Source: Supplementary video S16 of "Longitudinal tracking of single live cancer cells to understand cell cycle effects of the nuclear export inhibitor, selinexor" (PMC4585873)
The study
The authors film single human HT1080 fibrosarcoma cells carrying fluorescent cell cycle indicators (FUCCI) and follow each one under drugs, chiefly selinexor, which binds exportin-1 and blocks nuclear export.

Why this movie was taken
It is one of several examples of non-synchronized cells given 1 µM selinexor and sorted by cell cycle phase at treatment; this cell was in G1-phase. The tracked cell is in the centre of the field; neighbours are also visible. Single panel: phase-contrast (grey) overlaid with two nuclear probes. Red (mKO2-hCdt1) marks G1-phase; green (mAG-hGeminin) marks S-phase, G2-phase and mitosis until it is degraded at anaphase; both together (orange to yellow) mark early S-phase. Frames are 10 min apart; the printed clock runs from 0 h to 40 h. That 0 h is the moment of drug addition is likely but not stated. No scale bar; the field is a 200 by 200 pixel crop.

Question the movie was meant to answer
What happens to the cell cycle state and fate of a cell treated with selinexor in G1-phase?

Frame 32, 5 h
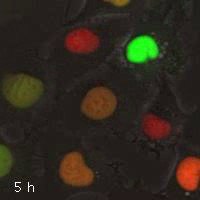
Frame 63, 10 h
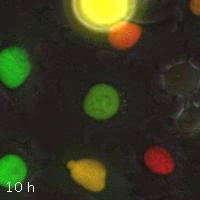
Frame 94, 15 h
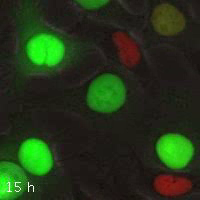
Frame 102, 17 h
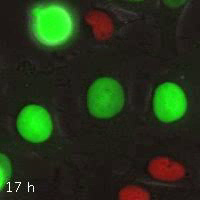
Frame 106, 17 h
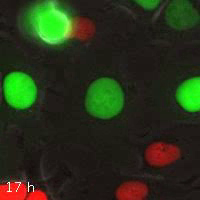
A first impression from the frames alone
HCdt1 clearance may slow with later S-phase entry under drug. Seen: the left neighbour goes from double-positive at about 4 h to geminin alone by about 7 h. The tracked cell takes from about 7 to 13 h, and the neighbour above it, which starts later, takes about 5 to 6 h and finishes near 16 to 17 h. Established: the FUCCI Cdt1 fragment reports SCF-Skp2 activity, so slow loss need not mean slow DNA synthesis. Inference: cells committed before or soon after drug addition may clear normally, while later entrants have had time to accumulate p21 or lose Skp2-cyclin A activity. The earlier reading that clearance is uniformly slow is therefore too simple.

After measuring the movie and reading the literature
Slow G1-marker loss does not track late entry
Four drug-treated cells in this movie lose their red G1 marker at different speeds as they start to turn green, but the slowness does not line up with how late each cell started, and one neighbour the first reader left out goes against the idea.

A cell entering S phase accumulates geminin and destroys the Cdt1 fragment, so the overlap of green and red is a crude timer of that switch. The first reader compared three cells and proposed that Cdt1 loss slows as cells enter S later under selinexor.

The tests that would settle this (many uncensored cells in one acquisition, vehicle controls, a replication marker, Skp2 and p21 readouts) cannot be run on these files. What could be run was a ranking of few cells, and it does not establish the claim.

The clearing times are real. The left cell is red-free by about 7 h, the tracked cell by 12.3 h, the cell above by 16.5 h. Bleaching or display scaling does not explain them: neighbours in the same frames rise meanwhile.

The trend does not hold in the four cells that could be followed. The left cell enters the crop already double-positive, so its overlap is unknown. The tracked cell starts making geminin at 3.8 h, not 7 h. It overlaps for 8.5 h; the cell above, starting at 8.8 h, for 7.7 h. The omitted nucleus below starts at 3.7 h and overlaps for 12.3 h. Half-lives of the fall are 0.92 h (left), 0.93 h (bottom), 1.64 h (tracked) and 1.65 h (above). The left cell does fall fastest, as the first reader saw. But five hours' difference in entry changed nothing between the last two.

The bottom cell needs caution. Between frames 37 and 38 both probes spill into its cytoplasm and then refill the nucleus over about 100 minutes, consistent with transient envelope rupture, which may have delayed it.

Other movies leave a hint. One untreated and one inactive-isomer cell have half-lives of 0.40 and 0.35 h, two RO-3306 cells 0.84 and 0.67 h, six selinexor cells 0.92-2.59 h; the left cell and RO-3306 nearly meet. Pooling the six, half-life ranks with onset (rho 0.83, p 0.058) but less with start of decline (rho 0.54, p 0.30). Dropping the leaking cell gives rho 0.90, p 0.08; dropping the hand-picked S13 cell 0.70, p 0.23. Two onsets are censored; swapping their assumed order would give p 0.017.

The paper already says some selinexor cells stay yellow for over 20 h and plots S13's slow fall in Fig. 4e. It gives no rates or dependence on entry time in what I read. Its 6-8 h for untreated cells conflicts with S1, S10 and Fig. 5e, about 2 h.

Conclusion: prolonged, variable overlap is seen and already reported; slowing with later entry is not supported by S16, though not excluded. Cause is untested.

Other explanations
1. Clearance truly slows with time in drug (about 20%). For: pooled rank hint, S13 both latest and slowest. Against: S16 alone; the trend weakens by start of decline and without S13, a daughter born in drug, chosen by the authors as an example of slow transit.
2. Ordinary heterogeneity without a drug effect on rate (about 15%). For: the text gives 6-8 h of yellow in untreated cells and Fig. 1b shows about 7 h; the left cell overlaps RO-3306 cells, whose S entry the paper calls normal. Against: S1 and S10 give 1.3-1.8 h, one cell each; Fig. 5e gives roughly 13% yellow of a 16 h cycle, about 2 h. The paper's own figures disagree.
3. Display, bleaching or focus artefact (under 5%). Against: neighbouring nuclei in the same frames move in opposite directions.
4. Bottom cell alone (1 of 4): transient loss of the nuclear barrier. The leak is seen: sudden loss of both probes from the nucleus, cytoplasmic rise, gradual refill, nuclear bump; that this is envelope rupture is about 85% likely, that it caused the whole delay perhaps 40%. No envelope marker; cause untested.

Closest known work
Nearest, opened: PMC4585873 (source). Same cells and drug; reports variable, prolonged yellow state and plots it in Fig. 4e. Left as new: only clearance rates and their rank against onset in six cells, which are not significant.
PMC8630071 (opened in part): DNA damage acting through p53 lowers SKP2, raises p21/p27 and blocks S entry. A possible mechanism; differs: no nuclear export inhibitor and no FUCCI decay rates in the passages read.
PMC8155957 (abstract only): reviews S-phase Cdt1 degradation by CRL4-Cdt2. Differs: the FUCCI fragment 30/120 is the Skp2-type reporter (established knowledge).
PMC11564245 (abstract only): PIP-FUCCI marks S phase precisely. Differs: endothelial cells, no drug.
PMC6627020 (abstract only): HT1080 FUCCI nuclei deforming in confined migration; bears only on the bottom cell. Differs: 3D pores.
Searches combining selinexor with Cdt1, S phase or single-cell tracking returned no direct match.

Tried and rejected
- Comparing overlap length as the first reader did: rejected, onsets are censored for the left cell and S18.
- Green-equals-red crossing as a common start: rejected, depends on display gain and on each cell's brightness.
- Adding more neighbours (lower left, right edge, top edge in S16; edge cells in S18 and S1): listed in checks, but they leave the crop before clearing or cannot be linked reliably.
- Pooling movies: done, but acquisitions differ, two onsets are censored and one cell is hand-picked, so treated as a hint.
- An earlier statement that selinexor cells are clearly separated from all four comparison cells: softened, since RO-3306 and the left cell meet.
- S5 legend says 10 min frames, but its printed clock gives 8 h at frame 100, so I used 5 min.

